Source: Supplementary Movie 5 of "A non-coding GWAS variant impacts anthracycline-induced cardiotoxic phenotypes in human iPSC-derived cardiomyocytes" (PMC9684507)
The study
The authors use cardiomyocytes made from human induced pluripotent stem cells to ask whether rs28714259, a non-coding single-letter DNA variant (G or A) linked in earlier patient studies to heart failure after anthracycline chemotherapy, matters for how heart cells respond to the anthracycline doxorubicin, with or without pre-treatment with the glucocorticoid dexamethasone.

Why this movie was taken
It is one of six representative movies used for a movie-based contraction assay, covering G/G and A/A cells, each in control, doxorubicin, and dexamethasone-then-doxorubicin conditions. This one shows A/A cells (two copies of the risk allele) 24 h after 1 µM doxorubicin, without dexamethasone. It is a single panel of a connected sheet of cardiomyocytes, 10x phase contrast, 37 °C and 5% CO2; there is no fluorescent marker. The methods give fast capture at 5 ms intervals for 15 s per field, converted to 12 frames per second movies; how each movie frame maps to real time is not fully clear. No clock or scale bar is visible.

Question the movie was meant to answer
Do these cells contract after doxorubicin, and if so how strongly, how often and where in the field?

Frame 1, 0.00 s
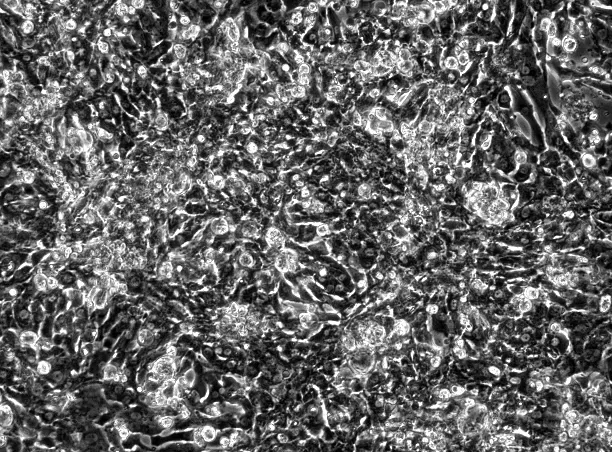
This is a sheet of human iPSC-derived cardiomyocytes, homozygous for the risk allele, 24 h into 1 µM doxorubicin. In a healthy sheet, each action potential opens L-type calcium channels, calcium release from the sarcoplasmic reticulum amplifies the signal, and troponin lets myosin pull on actin. Gap junctions pass the excitation on and adherens junctions and desmosomes transmit the force, so neighbours shorten together, usually without external pacing. In other work, doxorubicin traps topoisomerase IIβ on DNA and damages mitochondria, disturbing energy supply and calcium handling. The movie asks how much of that beating remains, and where.

The sheet is still largely attached and crowded: elongated cells pack side by side in locally aligned groups, their edges picked out by phase halos, so the physical contacts needed for coupling could persist. Many compact, refractile round bodies and granular mounds sit on or among them. Some are probably rounding or dying cells and their remains, but piled-up cells from differentiation look similar, and without the control I can't assign them to the drug. Near one edge the sheet opens around a few broad, flat cells, possibly non-myocytes. Contraction can't be judged from one still; displacement that recoils in later frames would show it.

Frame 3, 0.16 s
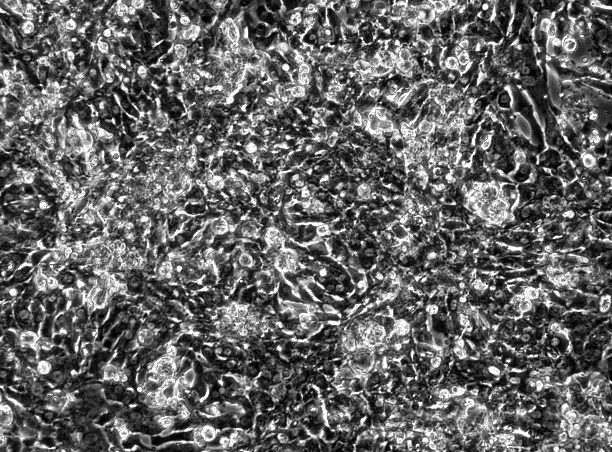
The sheet is probably finishing a relaxation and then comes to rest. At 0.00 s many cells are still slightly displaced from the positions they reach by 0.08 s, and the shift is local, differing in direction from one group to the next: a small cell cluster beside the dark gap slides back a short way, while other neighbours hardly move. Drift or a focus change would carry everything together. From 0.08 to 0.16 s the cardiomyocytes keep their lengths and spacing.

This is what the tail of a beat should look like. SERCA and the sodium-calcium exchanger clear calcium from the cytosol, troponin-tropomyosin blocks myosin binding again, crossbridges let go, and the stretched cells and their attachments spring back. The recoil suggests that some A/A cells still contract 24 h into doxorubicin, although the shortening before it fell outside the movie. One small return movement says nothing yet about rate or force; the next upstroke would confirm it.

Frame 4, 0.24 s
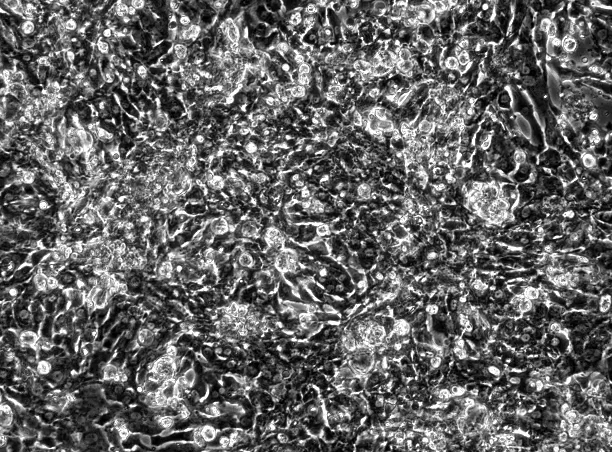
The sheet remains mechanically quiet. Around the large refractile mound, where contraction should show easily because cell borders are crisp, the cardiomyocytes keep their lengths, the mound keeps its outline, and the spindle-shaped cells in the thinner region beside it are not tugged. No group of neighbours shortens together, so there is no sign of a contraction wave entering or leaving this part of the sheet.

The unchanged positions argue against these cells being partway through a strong, synchronous twitch, in which both shortening and relaxation would displace passive neighbours. Coming straight after the small recoil at the start, they best fit cells at resting length between beats, with calcium low and myosin mostly detached until the next action potential. Phase contrast shows movement rather than voltage or calcium, so a weak, nearly isometric contraction could still go unseen, and this short pause cannot say how long the rest lasts.

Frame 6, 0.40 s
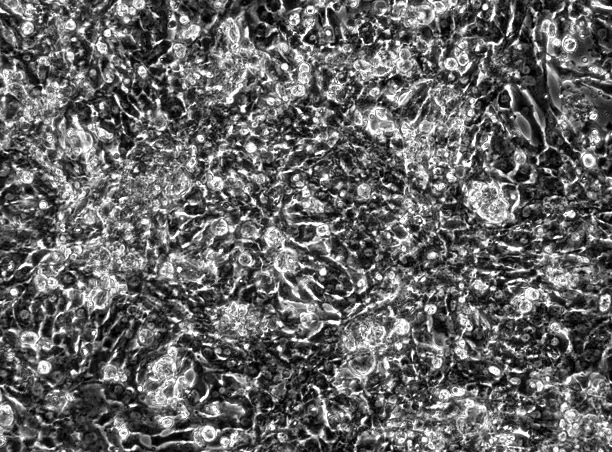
The sheet contracts. The cardiomyocytes hold still to 0.32 s and then, within one frame step, groups across the whole field are pulled in different directions by 0.40 s. The dense sheet well away from the dark gap moves furthest. The small round cell above the gap is dragged toward the neighbouring granular mound by about a tenth of its own diameter, and the cells below the gap shift away from that mound. The spindle-shaped and flat cells at the thin margin follow, but only about a quarter as far as the dense sheet. Neighbours converging and separating like this cannot be drift or a focus change.

Such a fast, shared onset fits an action potential spreading through gap junctions and triggering calcium release in many cells almost together. In other human iPSC-derived sheets excitation travels about 0.2 m/s [PMC7511828], which would cross a millimetre in about 5 ms, too fast to follow here. So A/A cells still excite, couple and shorten after doxorubicin. Each shift is small because the cells are anchored to the dish and pull against one another, so its size is not a measure of force.

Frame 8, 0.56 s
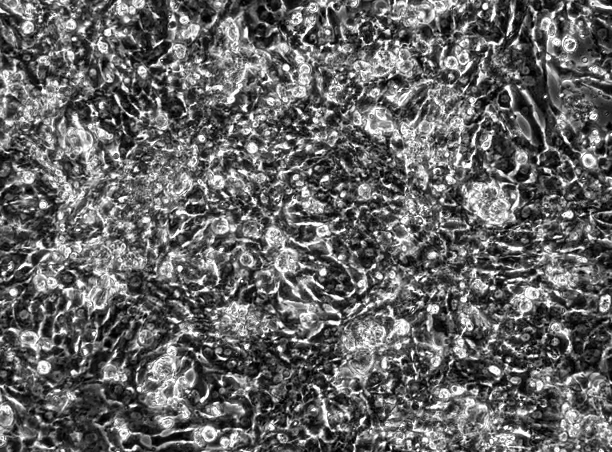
The beat continues, and the balance of pull within the sheet changes. By 0.48 s the small round cell above the dark gap, dragged toward the granular mound at 0.40 s, has swung past its resting place to the other side; the cells below the gap also reverse and draw up toward it, and the large refractile mound is carried a short way. At 0.56 s the sheet is still displaced but beginning to ease in places. The thin margin moves in step, though much less.

The reversal is best explained by cells that do not all pull equally or for equally long. Early or stronger groups shorten first and stretch their neighbours; those neighbours then pull back, or the first group relaxes while others are still contracting. In other iPSC-derived sheets on rigid plastic or glass, such multiphasic movement occurs even where action potentials are identical, and it disappears when the sheet is detached [PMC9299844]. It therefore need not mean patchy excitation or drug damage. The round cells are probably passive riders showing which neighbours are winning.

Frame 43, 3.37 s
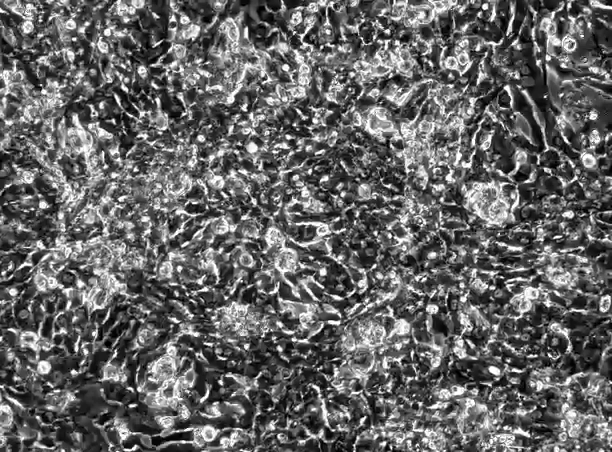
The A/A sheet beats repeatedly. It relaxes after the first contraction and contracts again at 0.88, 1.52, 2.01, 2.65 and 3.13 s, roughly every 0.55 s. Each time displacement appears across the field within a frame or two, lasts about 0.3 s, and gives way to a brief rest in which the cells are almost motionless, as at 2.97 to 3.05 s. By 3.37 s the 3.13 s beat is ending and the cells are returning. The same groups move the same way on every beat, so the shared rhythm fits excitation conducted through working gap junctions, and the full returns show that calcium clearance and crossbridge detachment keep up with this rate.

One small site does something different. A domed body beside the granular mound near the dark gap shifts late in the beats of 0.40, 1.52 and 2.65 s and stays shifted until the next sheet beat resets it, but makes no such late shift in the beats between. Its cells may need longer to recover and respond fully only to alternate beats, a local 2:1 response. A passive body flipping between two positions could look similar.

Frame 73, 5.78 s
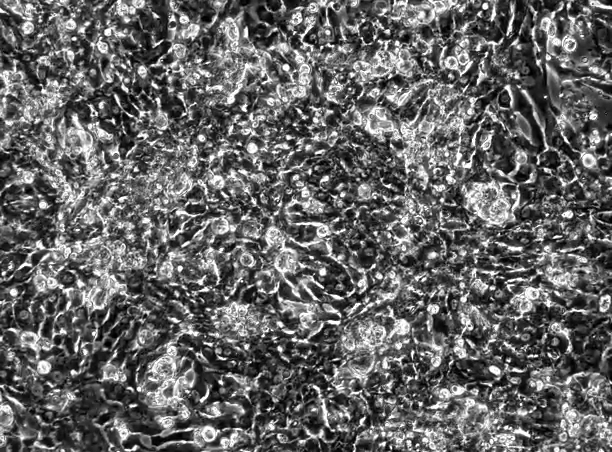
The sheet keeps beating at the same pace, with contractions starting at 3.77, 4.41, 4.97 and 5.62 s. From 5.29 to 5.53 s the cells rest; at 5.62 s cell groups are pulled out of place across the field, and at 5.78 s they are still displaced, late in that beat. The small round cell above the dark gap swings first toward the granular mound and then away on each beat, so the uneven sharing of pull between neighbours is a stable property of this sheet.

Between beats the cells come back almost exactly to their earlier positions. That argues against contracture, which severe calcium overload or ATP loss can cause when crossbridges fail to detach, and suggests that the energy supply for calcium pumping and crossbridge detachment is adequate from beat to beat. The domed body beside the mound shifts late in the beats of 3.77 and 4.97 s but not those of 4.41 and 5.62 s, keeping its two-to-one relation to the sheet.

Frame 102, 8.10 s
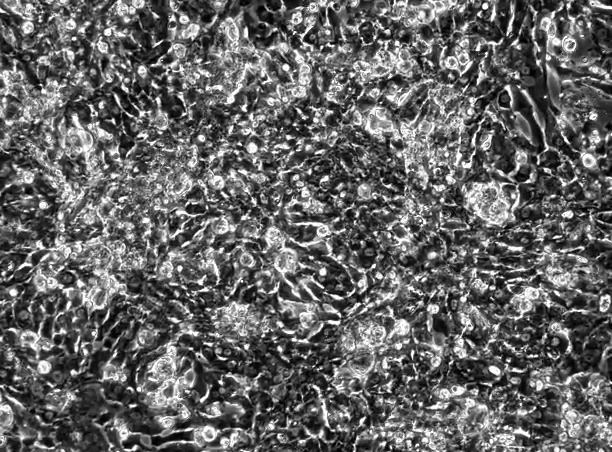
The cardiomyocytes go on contracting as a connected sheet, with beats starting at 6.18, 6.74, 7.38 and 7.94 s. They rest from about 7.70 to 7.86 s, pull on one another across the field at 7.94 s, and remain displaced at 8.10 s. Each displacement is as large as in the earlier beats, so there is no sign of fatigue or of a rhythm breaking up.

The time course bears on how fast the movie plays. Each beat keeps the cells displaced for about 0.3 s and returns every 0.6 s or so, normal durations for a fast twitch of human iPSC-derived cardiomyocytes. If each movie frame were only 5 ms, a whole beat would last about 20 ms, too short for calcium release, crossbridge cycling and relaxation. Playback is therefore probably close to real time and the sheet is beating at about 100 per minute. The domed body beside the granular mound makes its late shift in the beats of 6.18 and 7.38 s only, so its slow partner rhythm persists.

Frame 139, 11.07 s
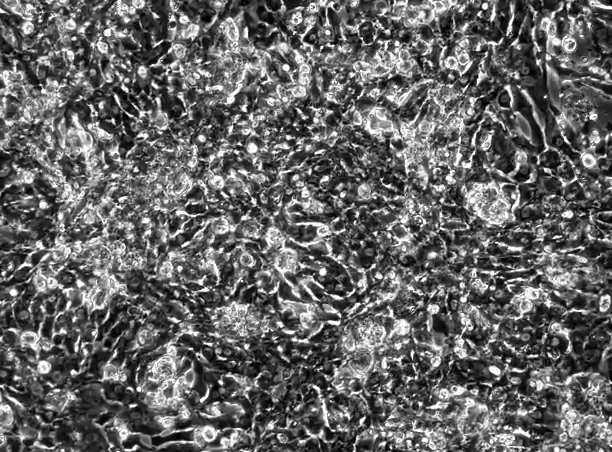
Five more beats pass, starting at 8.58, 9.06, 9.71, 10.27 and about 10.9 s. From 10.59 to 10.75 s the sheet rests, at 10.91 s it is pulled out of place, and at 11.07 s it is still displaced. The intervals vary from about 0.5 to 0.65 s, part of which is the coarse frame spacing, but no beat of the sheet is missing. The small round cell near the dark gap swings sideways and returns each time as a passenger on contracting neighbours, and the large mound is carried too, by less.

The movement is not confined to that spot: the dense sheet far from the gap moves at least as much on each beat, so excitation must be reaching most of it. The domed body beside the granular mound remains the exception, shifting late in the beats of 8.58, 9.71 and 10.91 s but not those of 9.06 and 10.27 s. No cell visibly detaches or rounds up, which says little about toxicity, since doxorubicin usually kills cardiomyocytes over hours to days.

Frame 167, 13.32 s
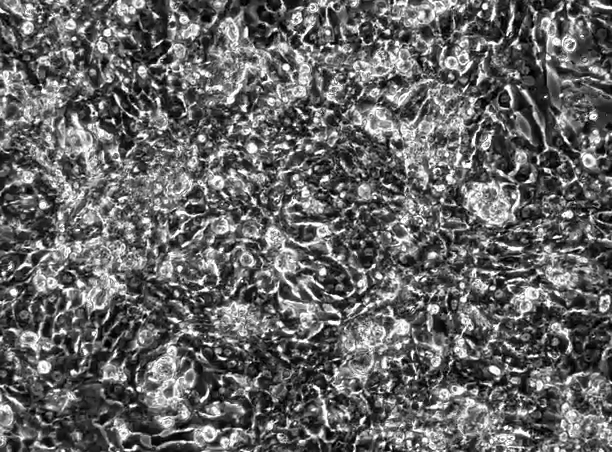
The sheet beats at 11.39, 12.03, 12.51 and 13.16 s and relaxes fully between. The cells are at rest from about 12.83 to 13.07 s, which is why the region around the dark gap looks unchanging there. At 13.16 s a new contraction displaces neighbours across the field, and at 13.24 and 13.32 s the cells are in the later part of it, with the pull around the gap reversed. The changing shape of the gap in these frames is therefore contraction and its internal tug between neighbours, not relaxation back to rest.

The resting positions have hardly changed, so thousands of crossbridge cycles per beat are being undone each time, and the contacts between cells bear repeated pulling without visible tearing. The domed body beside the granular mound again shifts late in alternate beats, those of 12.03 and 13.16 s. It has kept this alternation throughout, which fits a few cells whose recovery takes longer than one sheet cycle better than random failure, though phase contrast cannot show whether they are excited on the silent beats.

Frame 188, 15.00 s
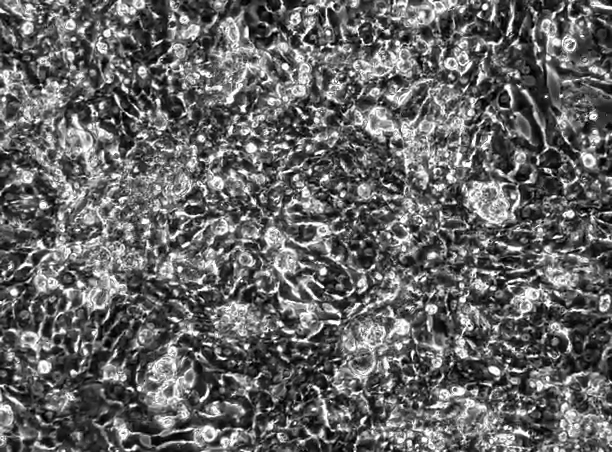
The A/A sheet is still beating as the movie ends, with contractions starting at 13.80, 14.28 and 14.92 s. It rests from about 14.68 to 14.84 s. At 14.92 s groups of cells are pulled across the whole field, including the small round cell above the dark gap, which moves toward the granular mound just as it did at the first contraction, and at 15.00 s the displacement persists. The large refractile mound is tugged only slightly and the thin margin moves least.

Over the movie this makes 26 contractions, one every 0.58 s on average, or about 103 per minute if playback is real time, with no dropped beat and no decline in displacement. These cells therefore keep automaticity, conduction and a complete contraction-relaxation cycle after doxorubicin. The domed body beside the mound completes its late shift only in every second beat, most recently that of 14.28 s. Whether the rate, the displacement or this local alternation reflects the drug or the risk allele has to come from comparison with the other conditions.

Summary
In cardiomyocytes, an action potential releases calcium, myosin shortens the cell, and calcium removal lets it relax. Gap junctions spread the excitation and adherens junctions and desmosomes pass on the force. These A/A cells, 24 h into doxorubicin, remain a beating sheet. The movie opens at the end of a relaxation, and 26 contractions then start between 0.40 and 14.92 s. Each displaces cell groups across the field within a frame or two, lasts about 0.3 s, and ends in an almost complete return to the same resting positions. Many groups reverse direction during a beat, as neighbours with different strength or timing pull on each other. There is no contracture, visible detachment or fading of the movement.

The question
Yes, the cells contract. The mean interval is 0.58 s, about 103 beats per minute if playback is real time, which the twitch duration supports. Movement is largest in parts of the dense sheet; the thin margin moves in step but only about a quarter to a third as far, and the mounds are mostly carried passively. Movement is small, typically around a tenth of a small round cell's diameter at the sites that move most, but it is not smaller than in the untreated A/A movie, where the same measurement gives nearly the same displacement. That control beats about 58 times per minute on the same frame timing and stays contracted about twice as long per beat. So this field differs from its control in being faster and briefer, not visibly weaker. The A/A movie with dexamethasone before doxorubicin also beats at roughly 105 per minute if it too spans 15 s, so these examples give no sign that dexamethasone restored the slower rate. One field per condition cannot establish an effect of drug or allele, and displacement on a rigid dish is not force.

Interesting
First, the rate is nearly double that of the A/A control, with shorter beats. Faster pacemaking would shorten the action potential and the contraction. Doxorubicin might raise automaticity, for example through diastolic calcium leak and inward sodium-calcium exchange current, but different starting cultures could explain it too. In other iPSC-derived cardiomyocytes, repeated low-dose doxorubicin raised the beating rate at day 4 and lowered it at day 6, a single exposure did not change it significantly, and higher doses made beating arrhythmic [PMC5065579]. I am confident of the rates and unsure of the cause. Recording the same wells before and after drug, with voltage and calcium dyes, would test it.

Second, a domed body beside the granular mound near the dark gap shifts late in every second beat and holds until the next, 13 times in 26 beats, about every 1.15 s. Its cells may recover too slowly for each beat, giving a local 2:1 response or alternans; a passive body flipping between two positions is the alternative. The alternation is clear, its cause a guess. The untreated A/A movie shows no comparable site, but it also beats slowly enough for such cells to follow. Pacing the control at 100 per minute while imaging calcium would separate rate from drug.

Third, the whole field starts moving almost together, which implies coupling. In other iPSC-derived sheets excitation travels at about 0.2 m/s [PMC7511828], too fast to follow at this frame spacing. The reversals within a beat fit the multiphasic motion of sheets on rigid surfaces [PMC9299844]. The original 5 ms frames, a gap-junction blocker, and a soft substrate would show how much is conduction and how much is mechanical tug-of-war.

